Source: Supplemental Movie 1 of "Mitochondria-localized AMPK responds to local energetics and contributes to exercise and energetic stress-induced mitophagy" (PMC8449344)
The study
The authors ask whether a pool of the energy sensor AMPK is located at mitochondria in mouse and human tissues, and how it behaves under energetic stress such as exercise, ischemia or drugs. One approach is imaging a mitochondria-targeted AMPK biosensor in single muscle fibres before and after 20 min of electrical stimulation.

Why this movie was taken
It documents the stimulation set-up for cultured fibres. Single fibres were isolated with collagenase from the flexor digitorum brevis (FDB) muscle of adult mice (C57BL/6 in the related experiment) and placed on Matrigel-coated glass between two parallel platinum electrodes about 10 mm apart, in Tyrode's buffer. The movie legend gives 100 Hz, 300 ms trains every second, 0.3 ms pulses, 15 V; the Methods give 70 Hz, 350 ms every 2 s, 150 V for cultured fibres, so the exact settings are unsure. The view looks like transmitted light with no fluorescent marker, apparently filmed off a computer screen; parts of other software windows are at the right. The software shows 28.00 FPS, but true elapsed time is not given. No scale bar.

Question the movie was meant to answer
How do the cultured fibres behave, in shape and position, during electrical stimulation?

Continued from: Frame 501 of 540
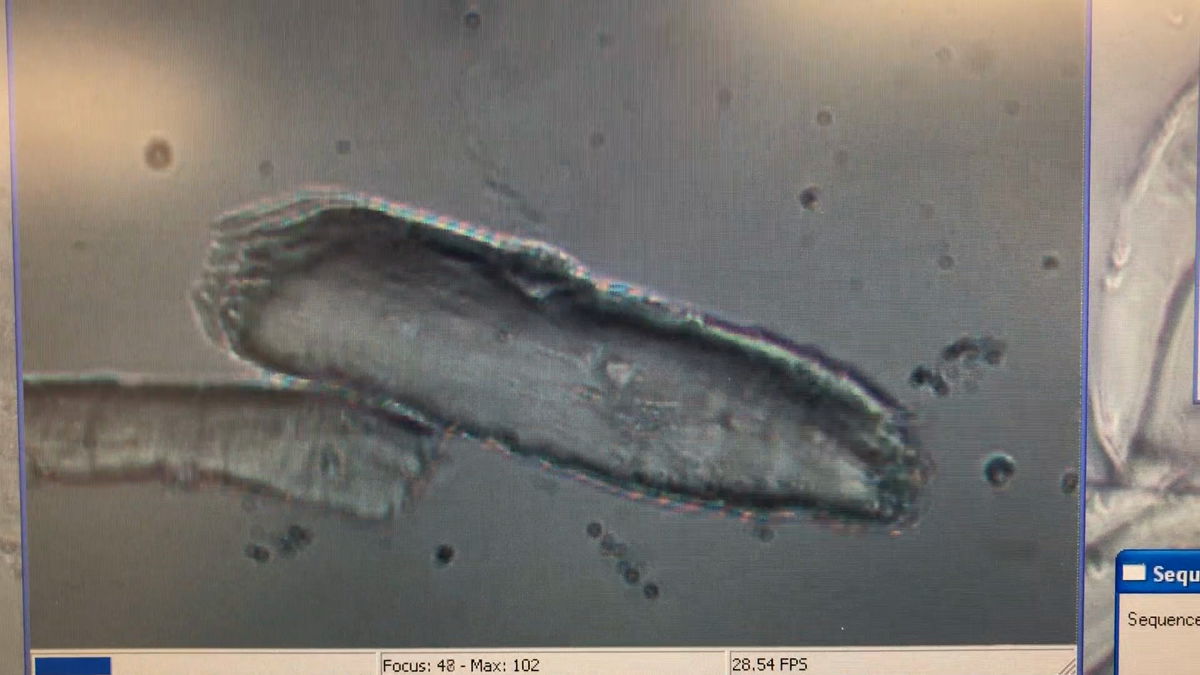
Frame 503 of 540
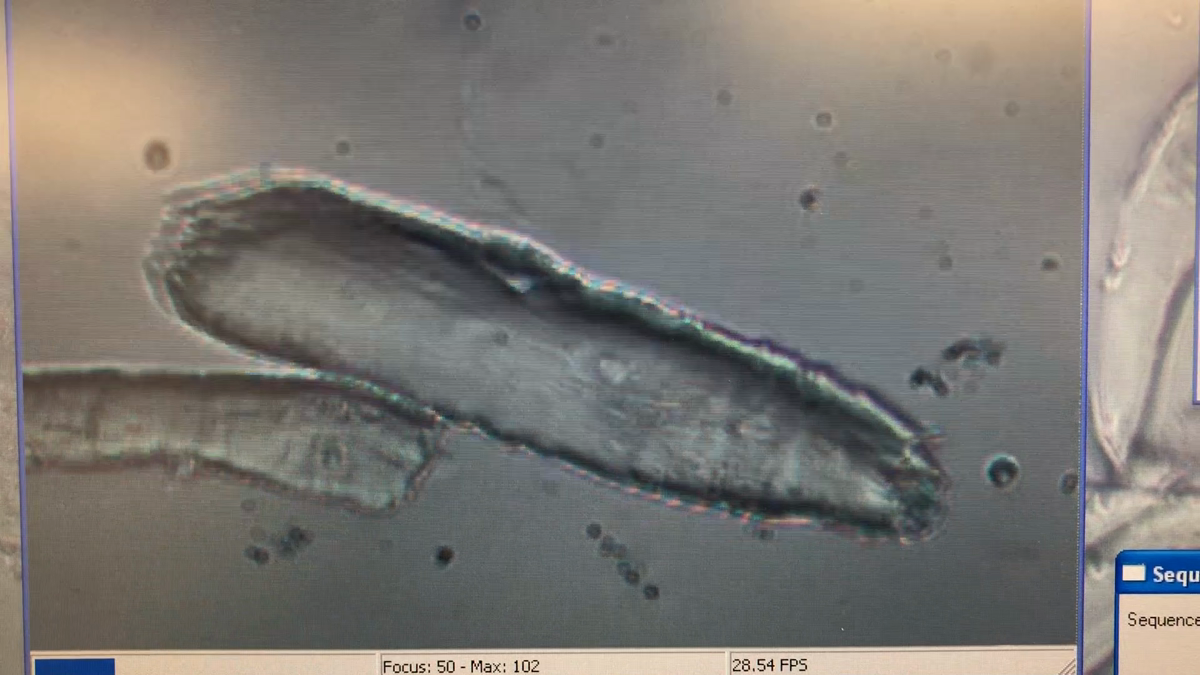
The main fibre is in the fast phase of its ninth relaxation, lengthening by about a tenth in two frames and slimming, as in the fourth. It has regained just over half of its lost length. The fluted end's outline stays doubled through frame 503, so release is continuing. Falling calcium is presumably switching off the thin filaments faster than myosin can rebind, letting titin and the surface sheath restore length. A similar pace at this stage after nine trains argues against slowed SERCA uptake or ATP-starved, rigor-like cross-bridges, though it says nothing direct about AMPK.

The fluted end moves two to three times as far as the ragged end and nears the particle, while the inclusion shifts only slightly, so the off-centre Matrigel hold probably persists. As the fibre slims, the wedge reopens and the neighbour's body follows sideways, more than the granules near its tip, without lengthening. Passive carriage still fits best, but motion out of view cannot be excluded.

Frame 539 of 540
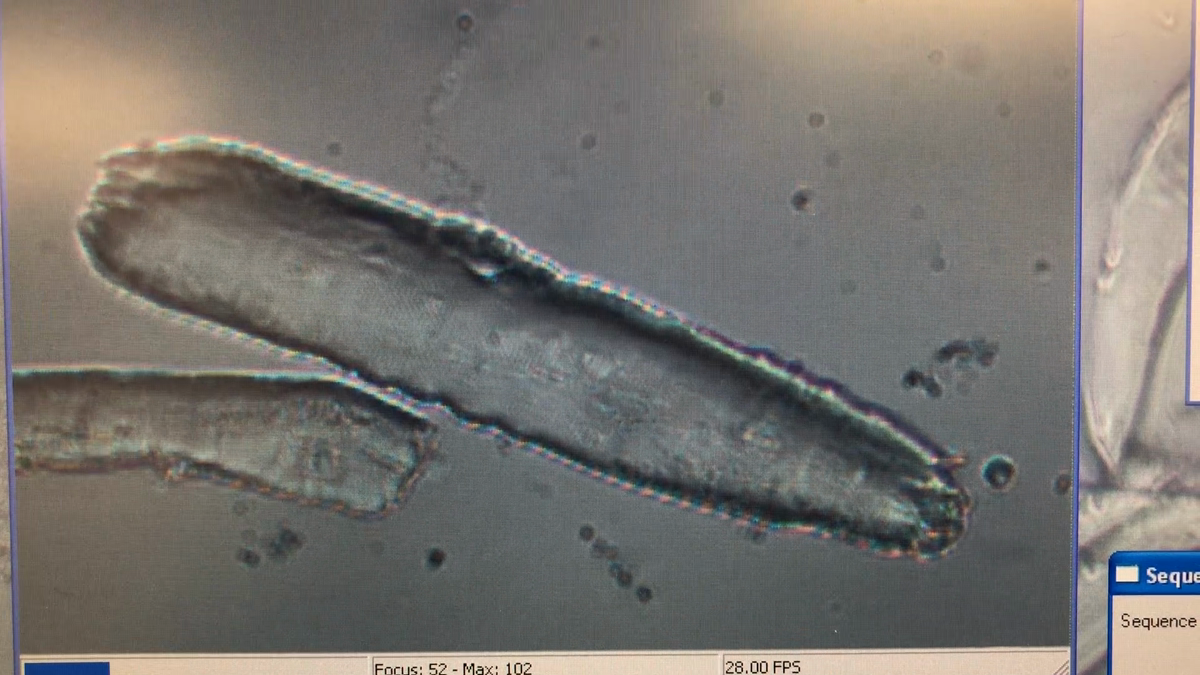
The main fibre finishes its ninth relaxation and rests to the end of the movie. By frame 509 it has regained nearly nine-tenths of its length and touches the particle, then creeps outward ever more slowly to frame 539. The fast return again fits falling calcium and cross-bridge detachment, and the creep passive recoil against drag. At rest, SERCA and Na⁺/K⁺ pumps probably still spend ATP. No tenth contraction appears, as expected, since the 61-frame cycle puts it near frame 549.

The fluted end again travels more than twice as far as the ragged end, and the wedge reopens, exposing the neighbour's margin without lengthening there. The reset is not perfect: over the cycles the resting fibre has become roughly 1.5–2% shorter and its fluted end has swung slightly toward the neighbour, leaving part of the particle exposed. Incomplete passive recoil, slight resting tension or creeping adhesion could each do this. The fibre thus shortens and recovers repeatedly without abrupt detachment, marked contracture or loss of shortening. This is probably only a brief sample of a 20-minute protocol, so later fatigue and AMPK activation remain untested here.

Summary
The main FDB fibre cycles between brief contraction and rest. Each train probably keeps calcium high enough for a fused tetanus. Cross-bridges then shorten the sarcomeres until calcium reuptake and passive recoil restore length; none of these molecular steps is imaged.

The fibre is already contracting at frame 1, is shortest near frame 8 and has mostly re-extended by frame 20. Eight more contractions begin near frames 60, 121, 182, 243, 305, 366, 427 and 488. Each time about four-fifths of the shortening comes within three to four frames; the fibre then tightens slowly, without a plateau, to about a quarter below rest length, and thickens. Release follows about 11–12 frames after onset. Fast re-extension and slow creep then fill the rest of the 61-frame cycle.

Shortening (25–26%), release timing and the speed of fast recovery do not visibly change over nine contractions, so excitation, calcium handling and ATP supply probably suffice over this short sample. One thing does change: the rest length falls step by step, by about 2%.

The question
The movie answers clearly for one fibre and only partly for cultured fibres in general. The main fibre shortens and thickens repeatedly (frames 8, 69, 192, 253, 377, 499), then returns nearly to its long, slim form (frames 59, 119, 235, 364, 479, 539). It stays attached: the fluted end travels about 2.4 times as far as the ragged end in every cycle. Its resting position still drifts. The fluted end swings slightly toward the neighbour and, from about frame 361, no longer fully covers the particle it first hid. The neighbour is pushed aside as a rigid piece, its visible length unchanged to within about 0.5%.

The regular timing supports electrode pacing, but no stimulus marker or unstimulated control proves it. Elapsed time, force, AMPK activity and behaviour over 20 minutes are not shown. In mouse soleus fibres, the same train pattern as this study's Methods (70 Hz, 350 ms, every 2 s) lowers force by about 30% by the end of a fatiguing run [PMC13115088], so later fatigue here is possible.

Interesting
1. The neighbour never shortens in the same field. It may be damaged, inexcitable or held fast, so fibres in one dish could face different energetic stress. I am fairly sure of the difference, not its cause. Calcium dye, a viability stain and a voltage series would test it.

2. Rest is not a perfect reset. The rest length falls by about 2% while immobile particles keep their places. Recoil cut short by the next train, slight resting tension from raised calcium, or adhesion re-forming at a shorter length could explain it. Confidence in the drift is fairly high, in its cause low. Longer rests, resting calcium and a myosin inhibitor would separate these. A dark fragment beyond the ragged end also jerks inward with each contraction in which it is visible, by less than a third of that end's travel, and moves outward from cycle to cycle until it leaves the view. Drag on a loose piece and pull by an unseen fibre both remain possible.

3. The fibre's still point lies about two-thirds of the way from the fluted end. In all nine contractions the fluted side of a bright inclusion shortens by about 28% and the ragged side by about 22%. Off-centre adhesion probably causes the lopsided travel, and adhesion, stiffness or damage near the ragged end the weaker shortening; uneven activation is not excluded. Confidence is moderate. Sarcomere-length mapping, calcium imaging and changed coating would test it, and show whether anchorage alters load and AMPK signalling.

